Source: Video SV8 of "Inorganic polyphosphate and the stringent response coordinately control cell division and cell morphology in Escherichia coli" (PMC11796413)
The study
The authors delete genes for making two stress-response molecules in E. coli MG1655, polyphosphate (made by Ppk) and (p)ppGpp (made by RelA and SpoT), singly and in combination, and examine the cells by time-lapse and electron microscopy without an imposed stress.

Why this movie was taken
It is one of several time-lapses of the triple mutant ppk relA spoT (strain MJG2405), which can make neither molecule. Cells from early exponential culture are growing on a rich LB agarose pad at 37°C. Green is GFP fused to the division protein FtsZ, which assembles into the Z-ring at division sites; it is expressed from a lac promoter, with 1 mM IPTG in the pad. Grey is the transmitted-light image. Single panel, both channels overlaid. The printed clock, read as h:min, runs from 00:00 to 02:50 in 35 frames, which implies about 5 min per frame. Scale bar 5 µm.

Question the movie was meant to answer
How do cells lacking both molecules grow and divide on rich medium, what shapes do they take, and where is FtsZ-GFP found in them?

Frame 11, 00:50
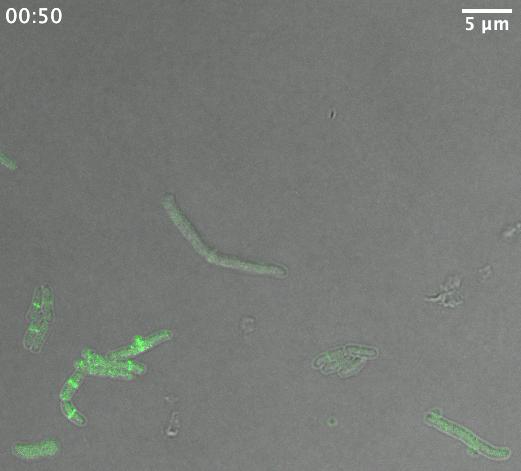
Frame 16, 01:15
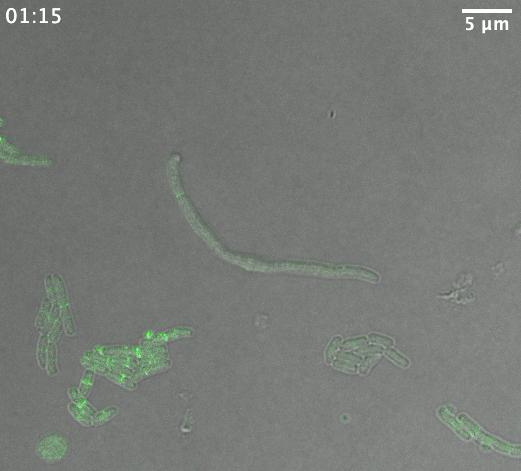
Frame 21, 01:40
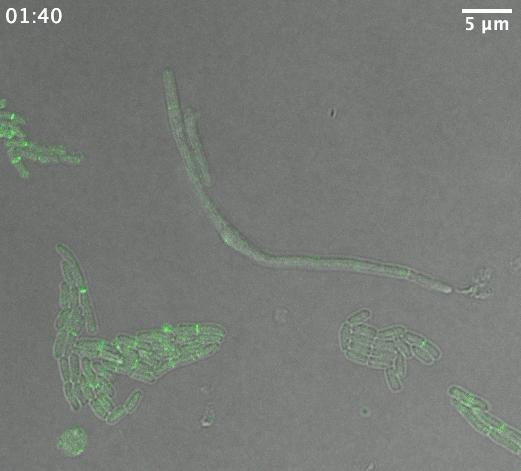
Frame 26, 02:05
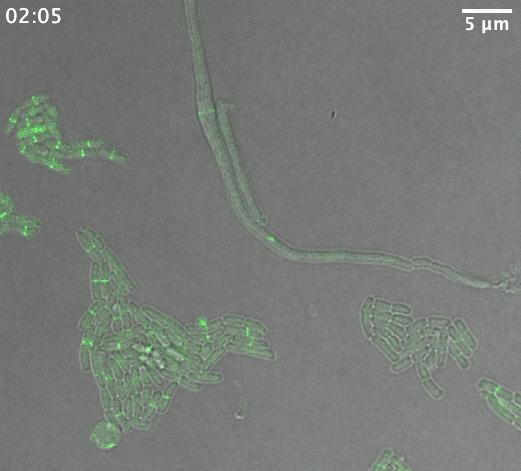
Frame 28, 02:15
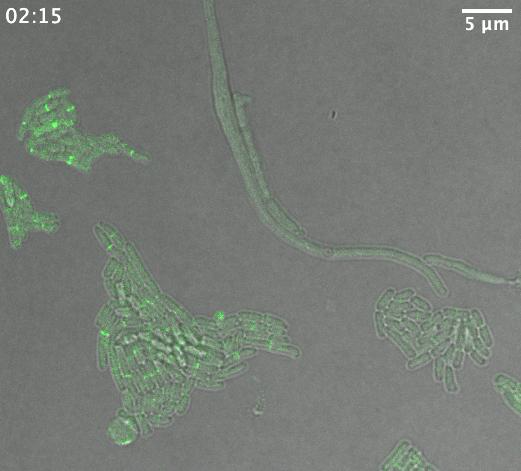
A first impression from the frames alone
A pole turns lopsided, then two-lobed, then carries a side arm. Seen: this pole broadens from about 00:45, shows a side knob by 01:15, is two-lobed by 01:40 and carries an arm of about 1 µm by 02:05. The arm stays on the piece after both flanking cuts and shows no clear FtsZ-GFP band. The lobing starts before any near-end division band appears, so it is not a by-product of that cut. Known: E. coli branches in Min or penicillin-binding-protein mutants, probably through misplaced FtsZ and inert wall. Inference: the pole regained side-wall growth, or a septum started off-axis. A minicell stuck to the pole is the main alternative. The background names neither deletion as a cause of branching.

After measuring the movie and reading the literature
A bacterial tip grows a short side arm
In one long E. coli cell lacking polyphosphate and (p)ppGpp, one end came to carry a side arm about 1 µm long that stayed attached through a later division, one more example of the branched cells the paper already describes in this strain and this video.

Two tests that a branch needs, a continuous envelope and new wall in the arm, cannot be run on this movie, and two of the first reader's claims came out against it.

Early broadening is not established. The pole's width relative to its body matches that of the filament's other pole at frames 10-13, with only an inconsistent excess at frames 14-17. The knob at frames 15-17 is a bright refractile spot that vanishes at frame 18 and may be a lifted tip. Nor does lobing clearly precede the nearby FtsZ band: the band is visible at frames 14-16, and clear lobing comes at frames 20-22, after the cut.

The late arm is real, in one cell. It is visible in 14 of 14 frames from 22 to 35, pointing into empty background. It projects 0.5-0.7 µm at frames 22-27 and 0.7-1.0 µm at frames 28-32. Slow lengthening is likely, but a slope-corrected measure was too scattered to give a rate. It stays through a second cut about 3 µm away. Its green exceeds a colour-bleed control in 14 of 14 frames, narrowly at frame 29. That fits GFP-containing cytoplasm, in a branch or in a minicell. No band is seen at its base, but the green is too coarsely stored to exclude a faint ring or a septum.

A true branch is the best reading, about 75%. A retained minicell is the main rival, since the strain makes polar minicells. Blebs and focus effects fit the late arm poorly. Cause is untested.

The finding is in the source paper. This video's legend says it shows branching cells. The authors count branching in 68 of 3081 triple-mutant and 43 of 2276 ppk relA cells, report none in wild type or the other strains, and see it without the reporter. Fig 7D shows a short side pole by electron microscopy. I saw branches in 2 of 4 other movies, SV6 and SV7, and none in SV4 or SV5, but no second short arm from an old filament pole. Branching with misplaced FtsZ and inert wall is known from min and PBP mutants, as summarised in PMC5515816. What is left as new is one pole's history.

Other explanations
1. Minicell retained at the pole (about 17%). For: the strain makes polar minicells (Fig 5A, Fig S6), and they would also hold GFP. Against: no band or gap seen at the base, no release in 65 min, probable lengthening. Not excluded: a thin septum would be unresolved. 
2. Off-axis or aborted polar septum leaving a lobe (a route to a branch, so not given its own share). For: rings occur near poles in this strain (Fig 5C); Fig S7 shows a ring moving to the side wall of a branched cell. Against: no ring seen here, weak because of colour blocks and 5-min sampling. 
3. Membrane bleb or debris (about 5%). For: blebbing, leaking cells occur (Fig 8). Against: green in the arm, rigid attachment, the piece keeps dividing; Fig 8B blebs are far smaller than the arm. 
4. Focus, tilt or overlap (about 3% for the late arm). Against: it points into empty background away from the neighbour for 14 frames. A good account of the bright knob at frames 15-17. 
5. Induced FtsZ-GFP as cause. Against: the paper reports branching without the reporter (Fig 7C) and none in wild type; none seen in SV4 (few cells).

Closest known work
PMC11796413 (source, opened): same strain, same video, branching reported and counted. Left as new: only the frame-by-frame history of this one pole. 
PMC5515816 (Xanthomonas citri minC, opened at its branch passages): branching after minC loss; its introduction summarises E. coli min mutants (Akerlund 1993, Gullbrand 1999) and PBP mutants (Nelson and Young 2000, 2001), with aberrant FtsZ and inert peptidoglycan at branch tips and sites. Same: branching rods with disturbed division. Differs: species and gene. The E. coli originals were not opened.

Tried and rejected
Head/body width against the other pole as a test of early broadening: no separation at frames 10-13, inconsistent excess at frames 14-17. 
Slope-corrected arm length: 2.7-24 px scatter because the body curves; rejected for rates. 
Green-excess map for a ring at the arm base: colour blocks nearly as large as the arm, not decisive. 
First arm-green test used distant background; repeated with a colour-bleed control beside the body, which it passed in 14 of 14 frames. 
Literature searches returned no other paper evidently on branching in ppk or relA spoT E. coli.

